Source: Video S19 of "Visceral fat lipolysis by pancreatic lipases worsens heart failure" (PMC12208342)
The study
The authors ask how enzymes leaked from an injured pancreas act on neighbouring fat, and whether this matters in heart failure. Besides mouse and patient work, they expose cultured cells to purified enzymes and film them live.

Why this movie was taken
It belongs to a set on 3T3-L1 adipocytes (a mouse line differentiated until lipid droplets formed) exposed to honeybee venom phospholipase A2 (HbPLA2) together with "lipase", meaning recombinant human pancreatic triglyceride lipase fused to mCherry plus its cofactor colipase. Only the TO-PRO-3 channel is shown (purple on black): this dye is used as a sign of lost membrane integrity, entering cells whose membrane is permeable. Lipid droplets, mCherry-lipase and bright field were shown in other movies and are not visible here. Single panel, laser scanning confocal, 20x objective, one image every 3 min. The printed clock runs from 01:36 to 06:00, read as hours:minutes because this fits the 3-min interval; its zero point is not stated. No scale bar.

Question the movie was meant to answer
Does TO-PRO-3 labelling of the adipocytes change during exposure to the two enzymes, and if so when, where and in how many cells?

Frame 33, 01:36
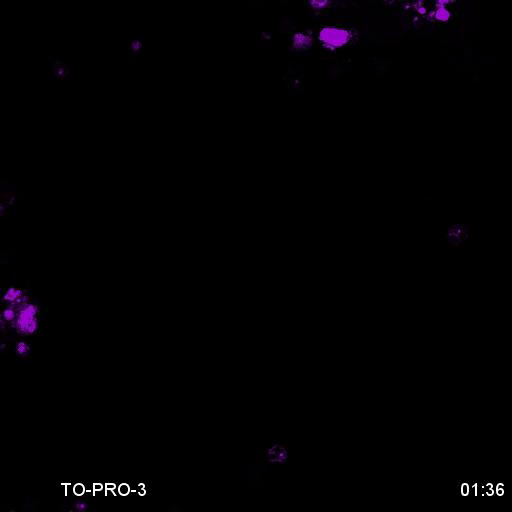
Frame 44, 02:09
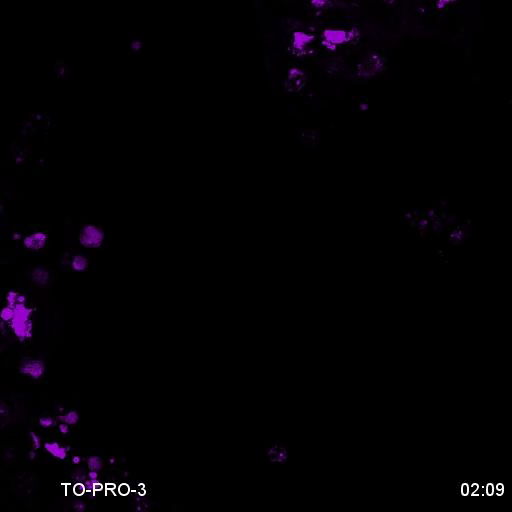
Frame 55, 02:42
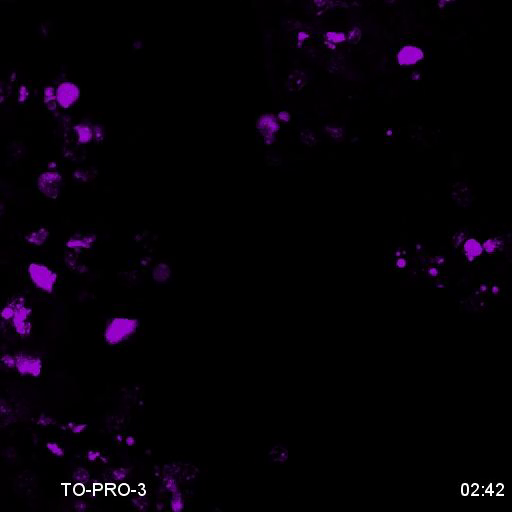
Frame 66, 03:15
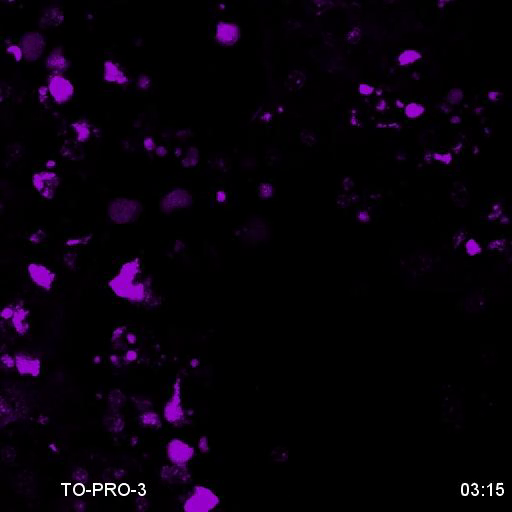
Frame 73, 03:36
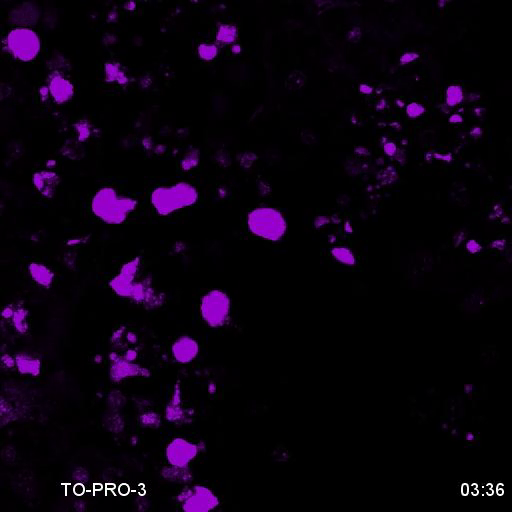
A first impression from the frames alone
The membrane-integrity dye labels attacked fat far more strongly than the nuclei of opened cells. Seen: round bodies with bright foci stay dim, while smooth bodies of other shapes reach the display ceiling. From the notes: companion recordings place neutral lipid and lipase in the bright bodies. Established: TO-PRO-3 is normally read as nucleic-acid staining in permeable cells. Inference: bright area here mainly reports lipolysed fat, so counting it as dead cells would mis-score both number and timing. Ionised fatty acids binding the dye, nucleic acid adsorbed on fat, or spill-over from concentrated lipase could each contribute.

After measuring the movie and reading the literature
Dead-cell dye lights up digested fat droplets
When a pancreatic fat-digesting enzyme entered these cultured fat cells, the dye meant to mark dead cells also filled the fat drops under attack: 49 of the 51 brightest spots at the end lay on fat, though at a fainter cut-off only 39 of 92 did.

No cell-free, nuclease or dye-free control exists for this experiment, so what follows shows where the dye goes, not why.

TO-PRO-3 marks two things in these cultures. Small, round, speckled bodies of nuclear appearance are dim (four at frame 33, mean 25-36). Large smooth bodies reach the display ceiling, and the companion LipidTOX movie identifies them as fat: the channels register at zero shift and their correlation climbs from 0.04 to 0.93 as lipase sweeps the field. Early on, at frames 33-50, overlap is little or no better than chance; the case rests on frames from about 60.

Fat alone is not stained. At clock 01:36 only 1% of LipidTOX area carries TO-PRO-3; at 06:00, 98% of what survives does. Single drops switch: 24 of 28 traced bodies were LipidTOX-bright when the dye arrived, about 12 min after lipase where that could be timed, and brightened within about 6 min. Four were not, and four regions were dark again by the end. In seven bodies the dye filled the drop with no rim at onset.

The paper's other conditions act as controls. With untagged pancreatic enzymes (S13), both followed drops gained magenta and then lost green, so mCherry spill-over is not the source; 14 of 19 final bodies lay on former fat, but only 4 of 11 mid-movie, and one drop showed a magenta outline that surface dye could give. Phospholipase alone (S17) gives compact bodies and none at the ceiling. With inactive lipase (Fig. S17) drops stay green. Under orlistat, drops surrounded by lipase do not turn magenta, though this is a blunt test. Active lipolysis is the shared requirement in the fields examined. Dye-fatty-acid binding is my inference; adsorbed DNA and autofluorescence remain open.

The consequence depends on threshold. At 06:00, 49 of 51 objects lie on fat at a high cut-off, but 39 of 92 at a moderate one, where they still hold 76% of the area. So area and brightness mainly report fat; a count of all objects is mixed. The paper counts TO-PRO-3 as dead necrotic cells and plots more with both enzymes than with phospholipase alone; part of that increment may be fat. I have not reproduced its count. Cell death itself is not overturned: dsDNA release is independent, and dye in fat still requires access.

Fig. 7D1 prints the matching shapes without comment. The source is the only paper I opened; abstract searches found no report for this dye. Cationic dyes binding fatty acids is a known kind, from memory.

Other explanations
1. mCherry spill-over: against, same staining with untagged enzyme in S13, and lipase-flooded drops unstained under orlistat. For: bright TO-PRO-3 lies almost wholly in mCherry areas (88-100%), but those cover up to 89% of the field. About 2%.
2. LipidTOX spill-over: against, LipidTOX-positive intact drops are dark at frame 33, and S13 bodies turn magenta as green fades. About 2%.
3. Released DNA adsorbed on fat: for, dsDNA release is highest with both enzymes (Fig. 7G) and one S13 drop has a magenta outline. Against, smooth filling with no rim in 7 bodies, though 20x sectioning blurs a rim. No nuclease test. About 18%.
4. Stained nuclei under collapsing fat: can explain mixed bodies and perhaps the 4 of 28 without LipidTOX at onset; not drops that stain as a whole. About 7%.
5. Autofluorescent or scattering fatty-acid soap: not excluded, no dye-free control. About 6%.

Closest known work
PMC12208342 (source) is the only paper opened. Same: it contains the images. Differs: reads the signal as uptake by injured cells. Left as new: the drop-by-drop measurement that the brightest TO-PRO-3 bodies are fat under lipolysis.

Abstracts only, not opened: PMC6482146, propidium iodide overstates bacterial death by binding extracellular nucleic acid; same kind of misreport, different target. PMC8623074, a cationic Nile Blue analogue stains yeast lipid droplets at high dose; no lipase dependence. PMC8488599, labelled-fat fluorescence assay of lipolysis; different principle.

From memory, untested: rhodamine-fatty acid lipase plates and Nile blue staining of acidic lipids, on which the label "known kind" rests. Seven title-and-abstract searches found no report for TO-PRO-3 on lipolysed droplets.

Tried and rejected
Spill-over from mCherry and LipidTOX (S13; intact drops at frame 33). Misregistration or chance overlap. Surface-only staining disfavoured, not excluded (a check against it; outline in a check for it). My first two S13 drop positions missed the drops and were redone. Absolute brightness between S17 and S19 was not compared because display scaling may differ. The orlistat test is weak: drops are already near white in the merge and few cells open. Not runnable here: cell-free drops, nuclease, dye-free imaging, spectral scan.

